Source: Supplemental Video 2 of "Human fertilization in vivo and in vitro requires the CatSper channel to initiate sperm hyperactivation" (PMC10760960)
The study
The authors test CatSper, a sperm-specific calcium channel made of many subunits, in sperm from men undergoing a fertility workup. They examine the men's genes, the swimming of their sperm, and records of their medically assisted reproduction.

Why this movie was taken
It documents an in vitro fertilization (IVF) attempt in which human oocytes were incubated with sperm from patient C5, who has a homozygous deletion of CATSPER2, a gene encoding a channel subunit. In IVF, sperm and oocyte are placed together and no sperm is injected. The paper names the oocyte, its coat (the zona pellucida) and the sperm. The image is a single grey microscope view with black bars at the sides; no fluorescent marker is described. No control sperm are described for this movie. The movie has no printed clock or scale bar in the frames seen, and the frame interval is not stated. Whether it is one continuous recording or several joined clips is not stated.

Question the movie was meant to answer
How do sperm from this patient interact with the oocyte during IVF, and what happens to the oocyte over time?

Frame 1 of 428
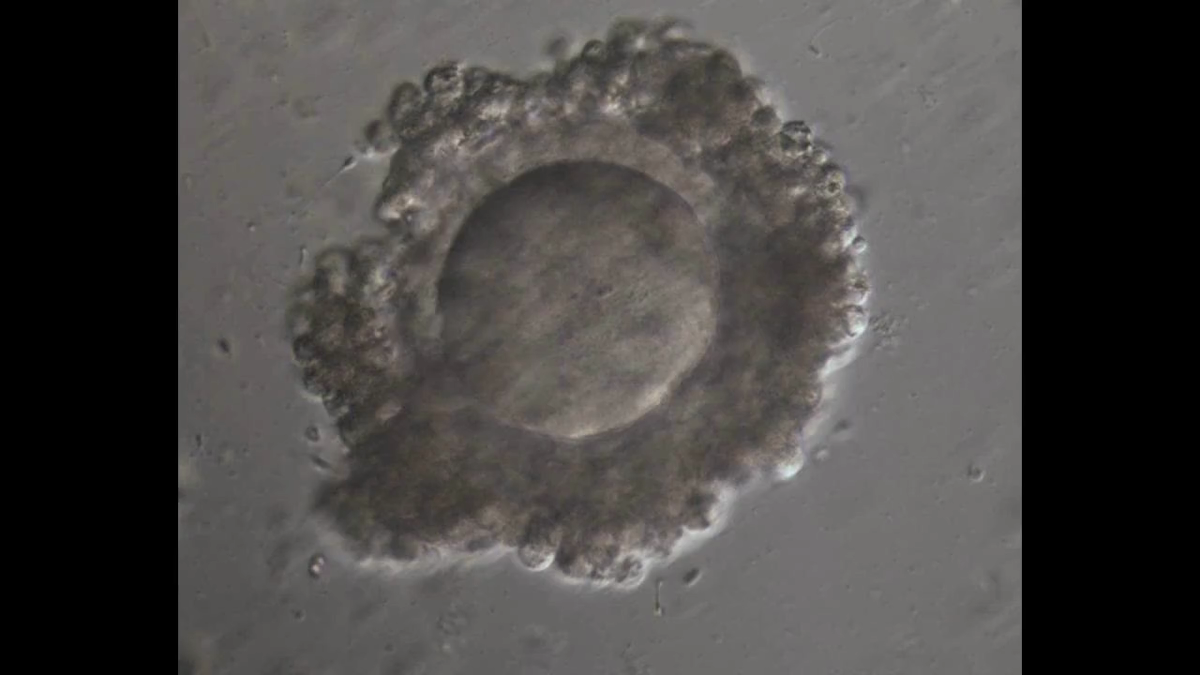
The oocyte sits inside its zona pellucida, still wrapped in the somatic cells that nourished it in the follicle. It fills most of the coat as a large sphere of fairly even, granular cytoplasm. The zona is clearest as the paler band on the side where the surrounding cells are thinnest. Elsewhere a dense, lumpy layer of corona and cumulus cells hides it, and I cannot make out a polar body or pronuclei, so maturity and fertilization cannot be judged yet.

Normally, sperm must pass these cells, bind the zona, bore through it and fuse with the oocyte membrane. Work on other human sperm shows that progesterone, which cumulus cells secrete, opens CatSper; the calcium that enters helps drive hyperactivation, the powerful, asymmetric tail beating thought to push sperm through the zona. Without CATSPER2 a working channel is not expected to assemble, so the patient's sperm may swim and perhaps reach the coat yet lack the force to cross it. This IVF attempt probes that step, because no injection bypasses it.

For now, a few sperm-like cells with thin tails lie in the medium and beside the cell mass, but none is visibly within the zona. A single frame cannot show whether they are swimming.

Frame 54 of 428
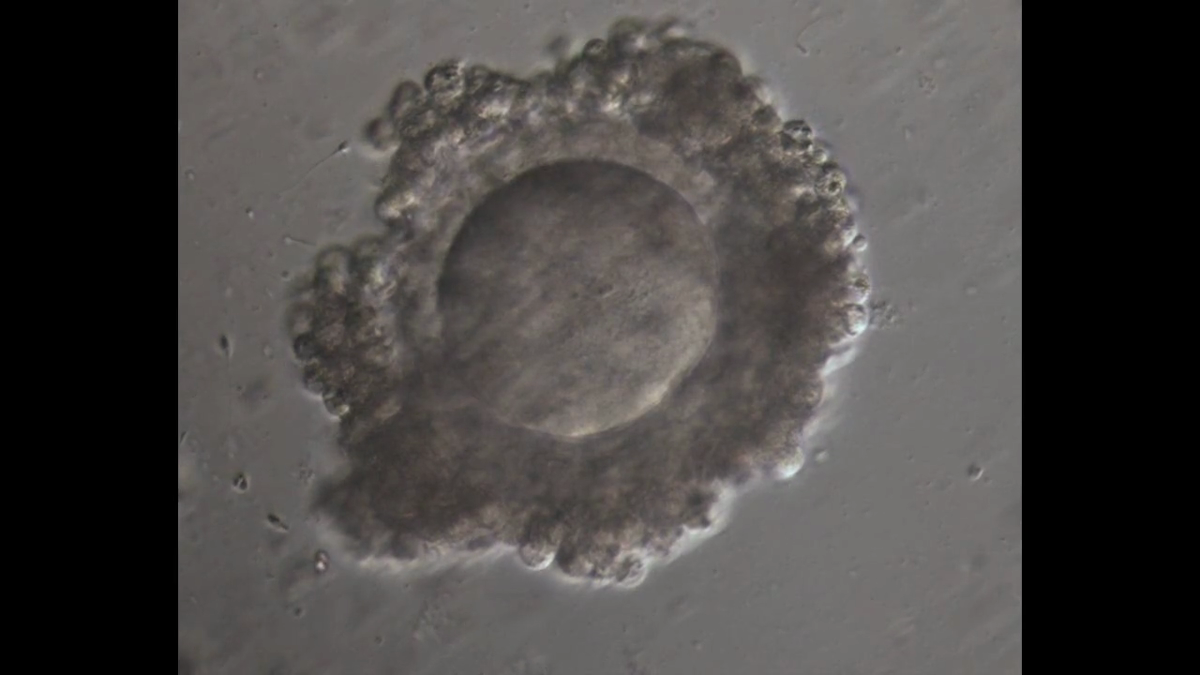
At least one of the patient's sperm is swimming, while those nearest the cumulus barely advance. The sperm below the mass turns, shortens and changes place from one image to the next, then leaves view by about frame 30. Bodies close to it hardly move, so fluid flow does not explain this. CATSPER2 loss has therefore not abolished motility in every sperm.

The sperm beside the upper lobe behaves differently. It moves little more than one head length, keeping its head near the outermost cumulus cells, and its long tail stays nearly straight whenever it is visible. That fits weak movement, adhesion or passive drift rather than strong beating. A second sperm pivots from upright to nearly sideways without entering the cells. A dark, sperm-like body beside the upper lobe slides along the cumulus edge, briefly showing a faint tail, and another on the underside moves inward until it merges with the edge. Some bodies near the lower lobe drift outward.

The cumulus-corona cells stay compact, so this barrier still stands. The oocyte keeps its size and granular texture, with no visible pronuclei or other sign of fertilization.

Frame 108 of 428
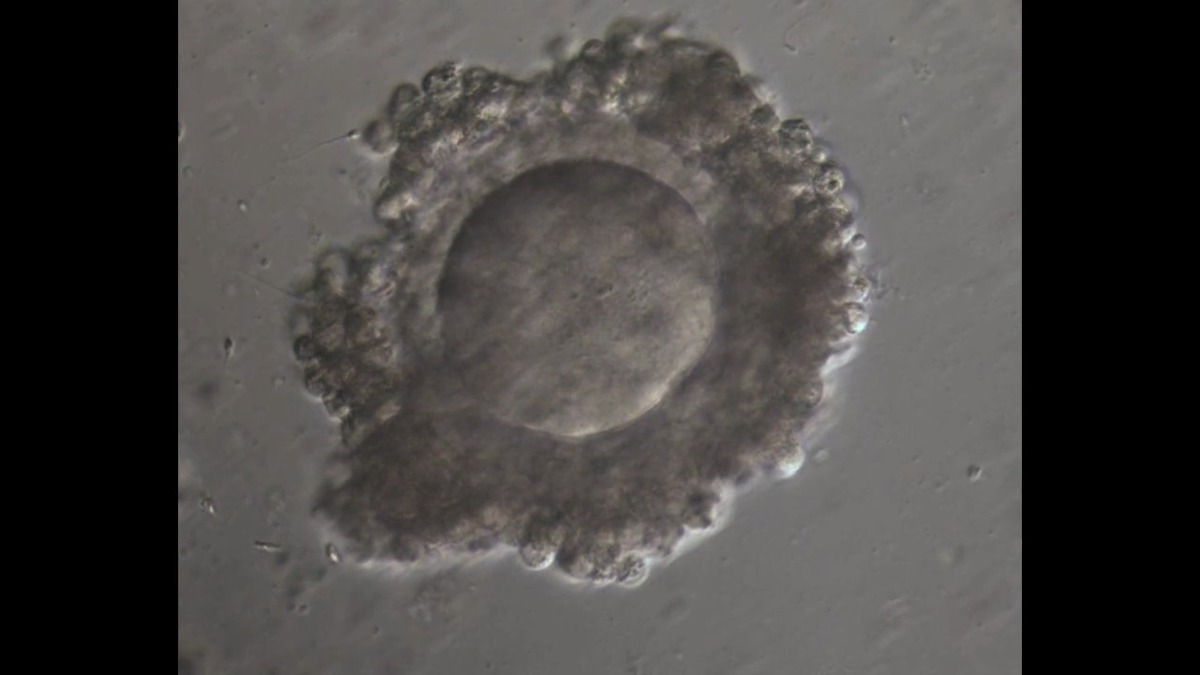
At least one sperm now contacts the cumulus, but slowly. The one beside the upper lobe creeps forward head first by about 6 µm (taking the oocyte as 115 µm), until its head lies against an outermost cell. Its tail trails behind and stays nearly straight throughout, so adhesion or drift may bring it in as much as beating does.

Contact does not always lead to entry. The dark body at the edge of the upper lobe comes away from the cells from about frame 58, turns to show an elongated, sperm-like outline in the medium, then fades. A thin tail-like line also becomes visible at the lobe below, partway through, and stays. It belongs to a different sperm from the one that pivoted earlier, because both are visible together before the pivoting one fades. Its head is hidden, so it may be stuck to surface cells or pushed between them.

Contact therefore does not seem to be the step that fails here, although no sperm is seen crossing to the zona. The loose bodies near the lower edge drift and turn slowly in differing directions. The cumulus stays compact and the oocyte unchanged, with no visible sign of fertilization.

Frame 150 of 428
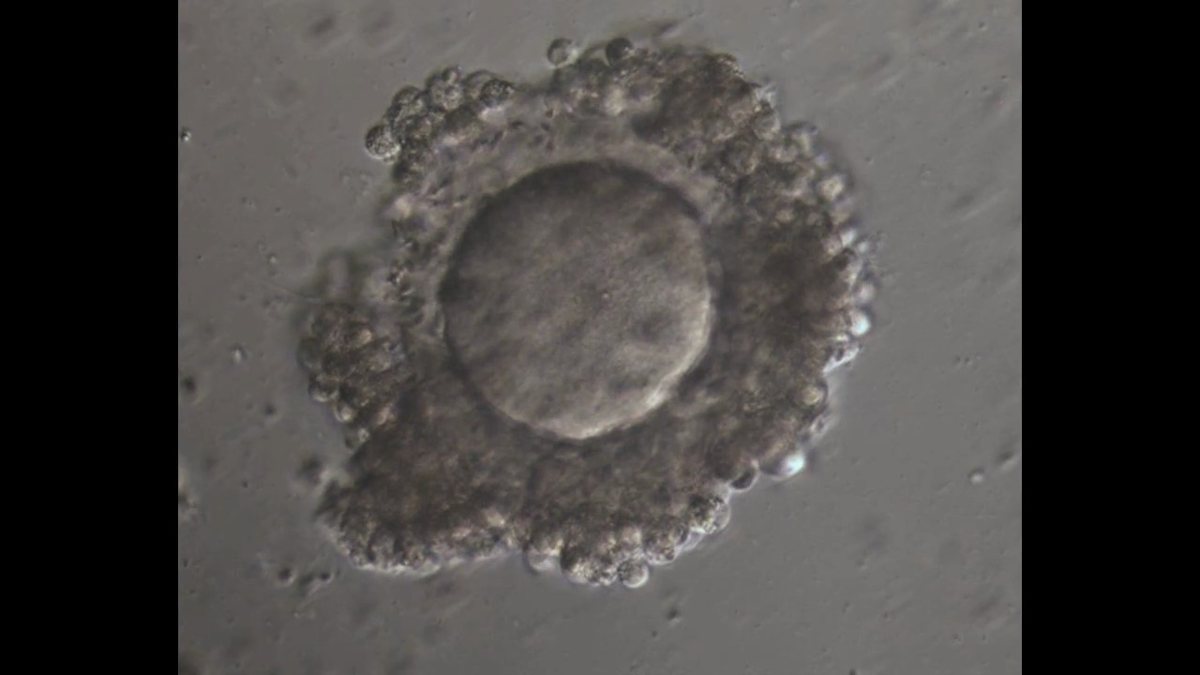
The oocyte and its coverings show no clear biological change here; the focal plane moves through the complex, so new levels come into view. The oocyte's smooth border sharpens while its central granules fade, and rounded cumulus cells along the upper margin become distinct as loose bodies in the medium blur or vanish together. The two cells now standing out at the top were therefore probably already there, not newly shed.

The sperm against the upper lobe also drops from view, so its loss cannot be read as entry or detachment. For the same reason, the tail-like line I reported appearing earlier may have come into focus, not arrived.

Something out of focus does travel, however. A blurred body runs from the medium to the underside of the cumulus between about frames 134 and 148, covering nearly half an oocyte diameter before it is lost at the edge. Bodies around it stay put, so it is probably a swimming sperm, though its tail is not visible.

Small dark, elongated bodies now show among the inner cells and over the upper-left zona. They could be sperm heads, but corona cell processes or fragments would look similar. None is seen crossing the zona, and this level reveals no pronuclei or certain polar body.

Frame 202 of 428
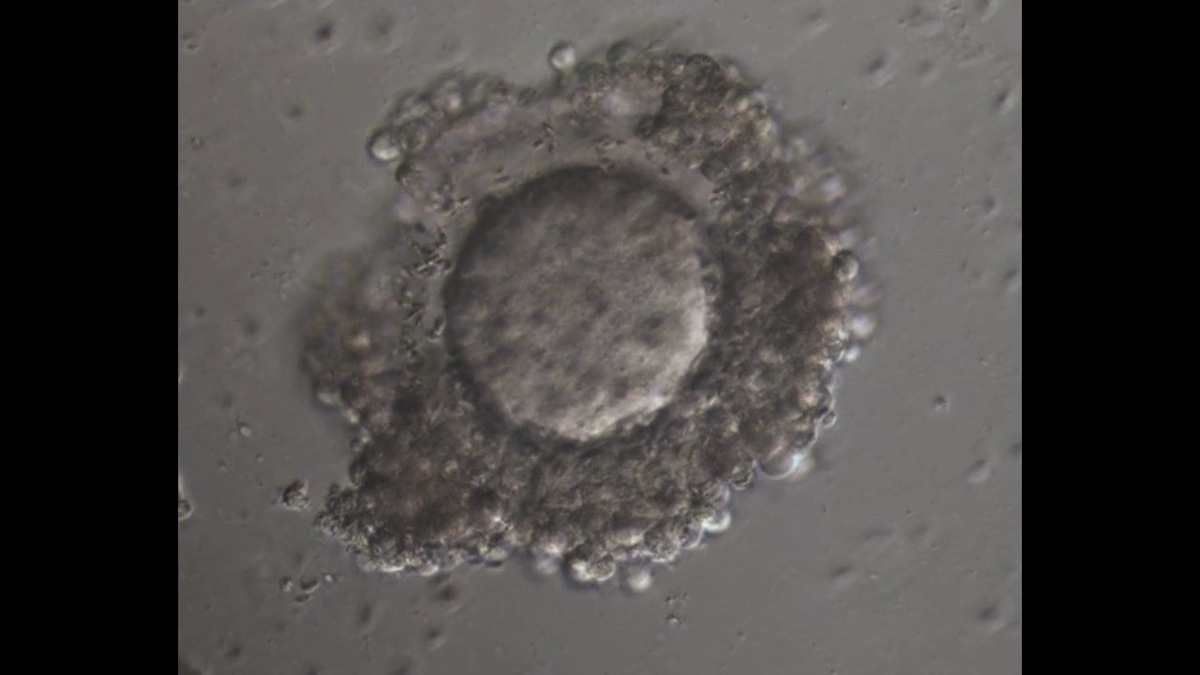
Sperm have very probably gathered at the zona. As focus continues to shift, the small dark bodies I was unsure of resolve into many slender, similarly sized forms, clustered along the zona's left side and scattered at various angles over its upper-left part. That uniformity fits sperm heads better than corona processes or fragments. They sharpen gradually while the left cumulus lobe blurs, so they were probably already there rather than arriving now. The clusters lie where the covering is thinnest, between cumulus lobes, so they need not have crossed a thick cumulus.

Their clusters keep roughly the same places, which suggests attachment, though I cannot resolve beating tails. None is clearly seen between the zona and the oocyte. In mice, CatSper-null sperm do not hyperactivate, a change needed to fertilize zona-intact oocytes (PMC2729922), so binding without penetration would fit; with no control, that is an inference.

In the medium, several blurred bodies cover long, nearly straight paths, some toward the complex and some away. A shared flow would not send them in opposite directions, so they are probably sperm swimming above or below focus.

A small rounded profile persists beside the oocyte's right margin; it could be a polar body or a corona cell. The oocyte's size and texture show no definite change, and no pronuclei are visible.

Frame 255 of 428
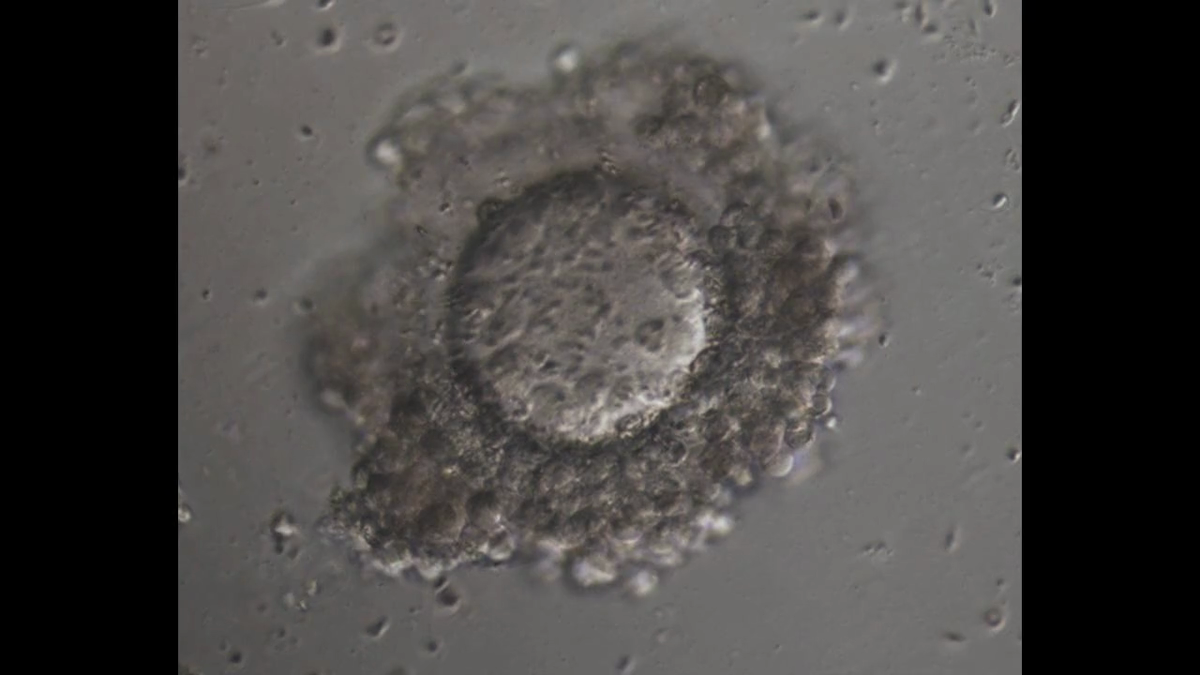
Many sperm appear to be bound across the face of the zona, not only around its rim, while others swim past. As focus leaves the oocyte's middle and reaches the coat over its face, soft dark patches sharpen into dozens of slender, similarly sized bodies lying at many angles. They were therefore probably already there, and some of the mottling I took for cytoplasmic texture was blurred sperm. Most keep their places, which fits attachment to zona glycoproteins. Although they overlie the oocyte, they come into focus with the coat, so this is not evidence of entry. Much of this face carries few cumulus cells, so sperm here may have reached the zona directly.

Free sperm are plainly motile. One, with a visible tail, swims down beside the cumulus for most of an oocyte diameter, and others cross the medium in different directions. CATSPER2 loss thus leaves ordinary swimming and zona binding possible. At the tens of micrometres per second typical of human sperm, such a run takes only a few seconds, too short to test whether the bound sperm can penetrate.

Tails of bound sperm are not resolved well enough to judge beating, and the depth of each head is uncertain. The rounded body among them is probably a leftover corona cell. At this level, pronuclei cannot be assessed.

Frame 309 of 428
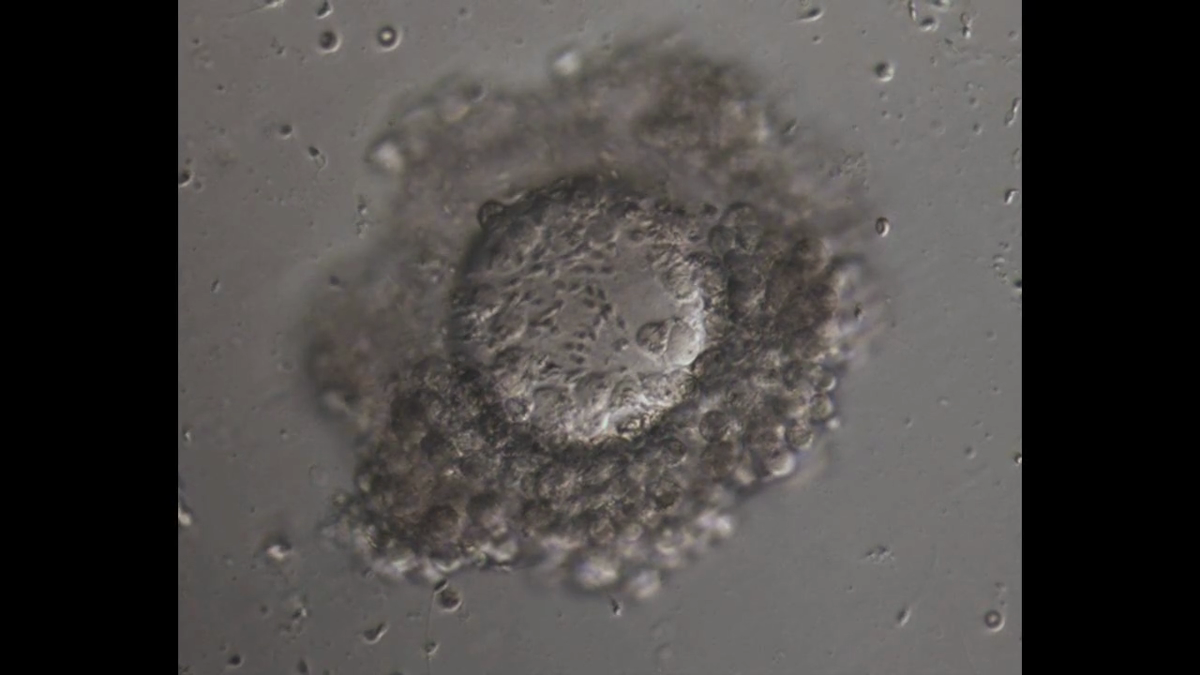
A sperm swims right up to the coat while dozens already attached stay still. It comes from the medium below, passes across the face of the cumulus and nears the zona's right margin, covering about one oocyte diameter in 50 frames. Others cross the medium in different directions, so these are self-propelled rather than carried by flow.

The slender bodies on the zona's outer face resolve into dark, oval heads of nearly uniform size as focus moves onto it, strengthening their identification as sperm. Neighbouring heads keep the same arrangement, so binding looks stable. Many show their long side, as if lying flat on the coat, though this cannot exclude shallow entry. Without CatSper they may lack the thrust to bore in, but if the free sperm swim at usual human speeds this interval lasts only seconds, so absence of inward progress is expected either way.

The heads are unevenly spread, leaving a nearly bare patch beside the remaining corona cells, which perhaps limited access there. The rounded cell at this patch sharpens together with the surface sperm, supporting a corona cell outside the zona over a polar body.

A smooth oval body drifts slowly from the cumulus's right edge. It shows no tail and moves far more slowly than the swimmers, so it is probably a loose cell. Pronuclei cannot be assessed.

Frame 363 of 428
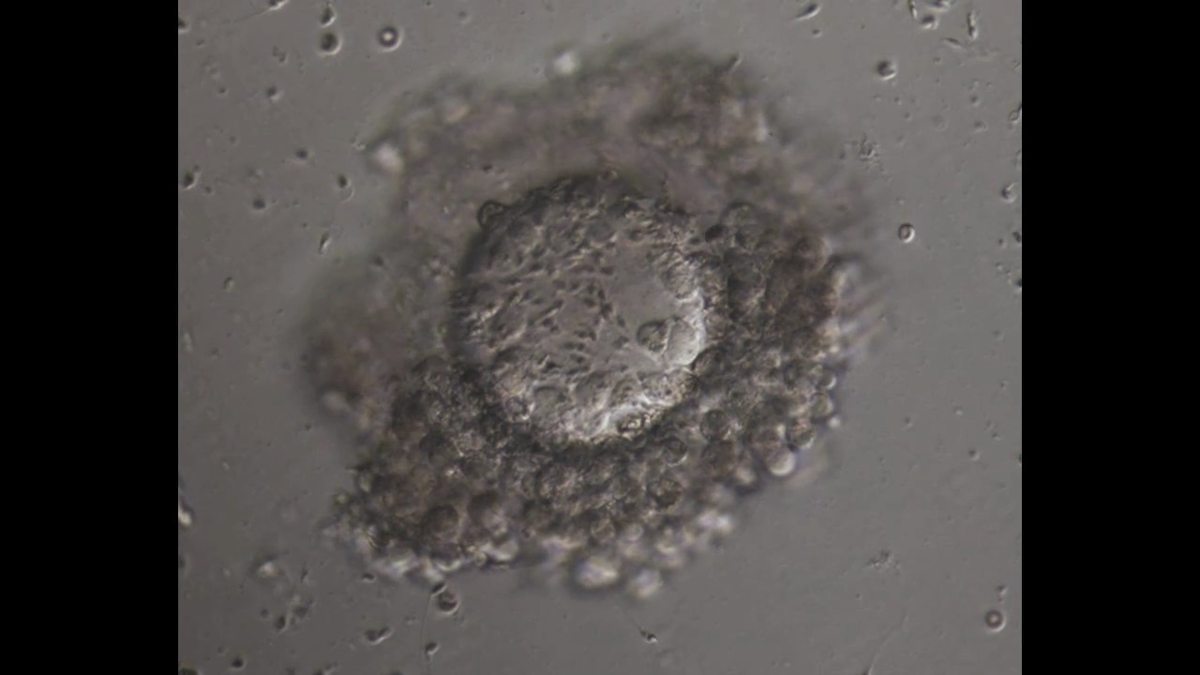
Free sperm swim onto the zona's face, and at least one moves off again, while the bound sperm stay where they are. With focus nearly steady, the bound clusters and bare patch persist. Meanwhile one sperm glides over the bare patch beside the corona cell and slows among the bound heads, and another crosses the lower part of the face and heads out over the cumulus cells. Contact with the coat therefore does not always hold them. In the medium, another covers about 1.3 oocyte diameters on an almost straight path. Such progressive swimming fits motility without hyperactivation, which usually makes sperm turn more, but there is no control.

At usual human swimming speeds these 54 frames last only seconds. In human IVF filmed elsewhere, the first sperm reached the oocyte membrane on average 96 min after insemination (PMC3463667), so the lack of inward progress here cannot show failed penetration.

A sperm below the cumulus moves slower, about three head lengths outward, head first and swinging from side to side. The oval body beside the cumulus turns to show a round, dimpled disc about 7 µm across, probably a red blood cell. A dark body appears partway through among corona cells at the upper right of the zona and stays, unidentified. The cumulus remains compact, and fertilization still cannot be judged.

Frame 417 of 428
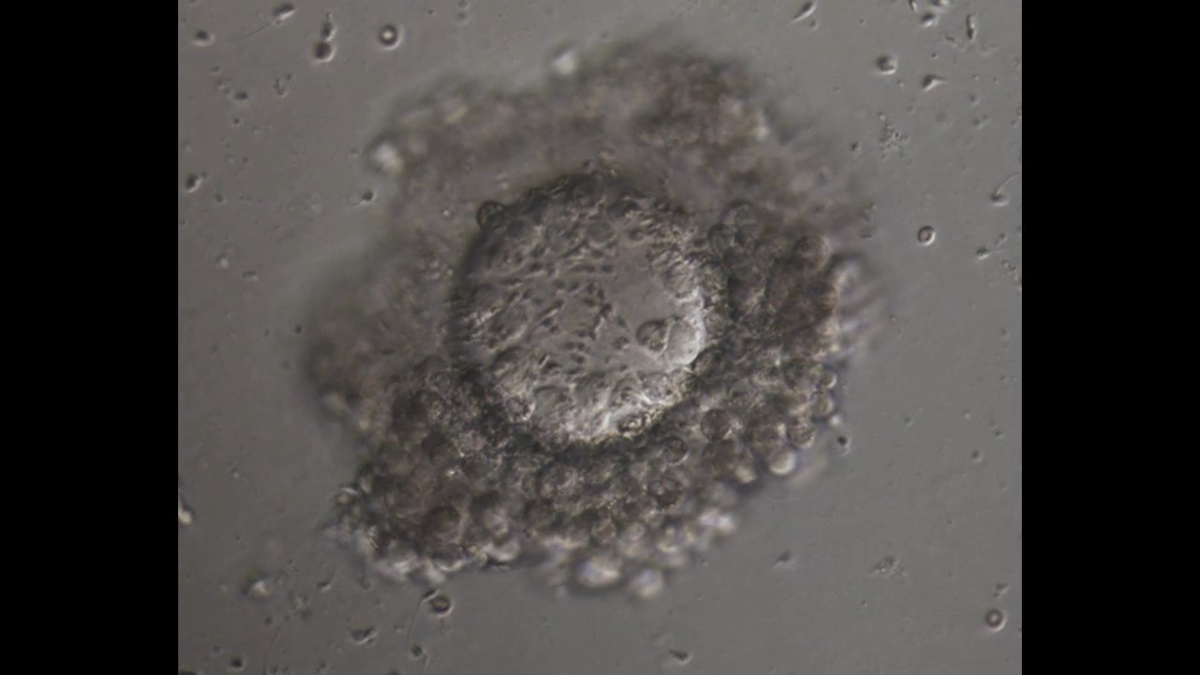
Motile sperm keep passing the complex while the zona-bound ones hold their places. A sperm that crossed the zona's face now swims off past the right side of the cumulus into the medium, and another runs along the cumulus's underside and out, covering more than one oocyte diameter. These fast, directed paths run among loose cells that hardly move, so they are swimming, not drift. The slower sperm below the mass advances only about three more head lengths. Another nearby shifts its head slightly while its long tail still reaches toward a loose cell, perhaps tethered there.

On the zona, the main clusters, the bare patch and most neighbouring heads persist with focus almost steady, which fits stable attachment. The heads twitch slightly more than the cumulus cells, so weak beating is possible, though passing sperm may add to this. Shallow entry remains unresolved, and at ordinary swimming speeds the interval is only seconds long, so it does not test penetration.

The dark body I noted among the upper-right corona cells turns and fades, so it was not a lasting arrival. The probable red blood cell hardly moves. The cumulus remains compact; this view of the zona's face cannot show whether the oocyte is fertilized.

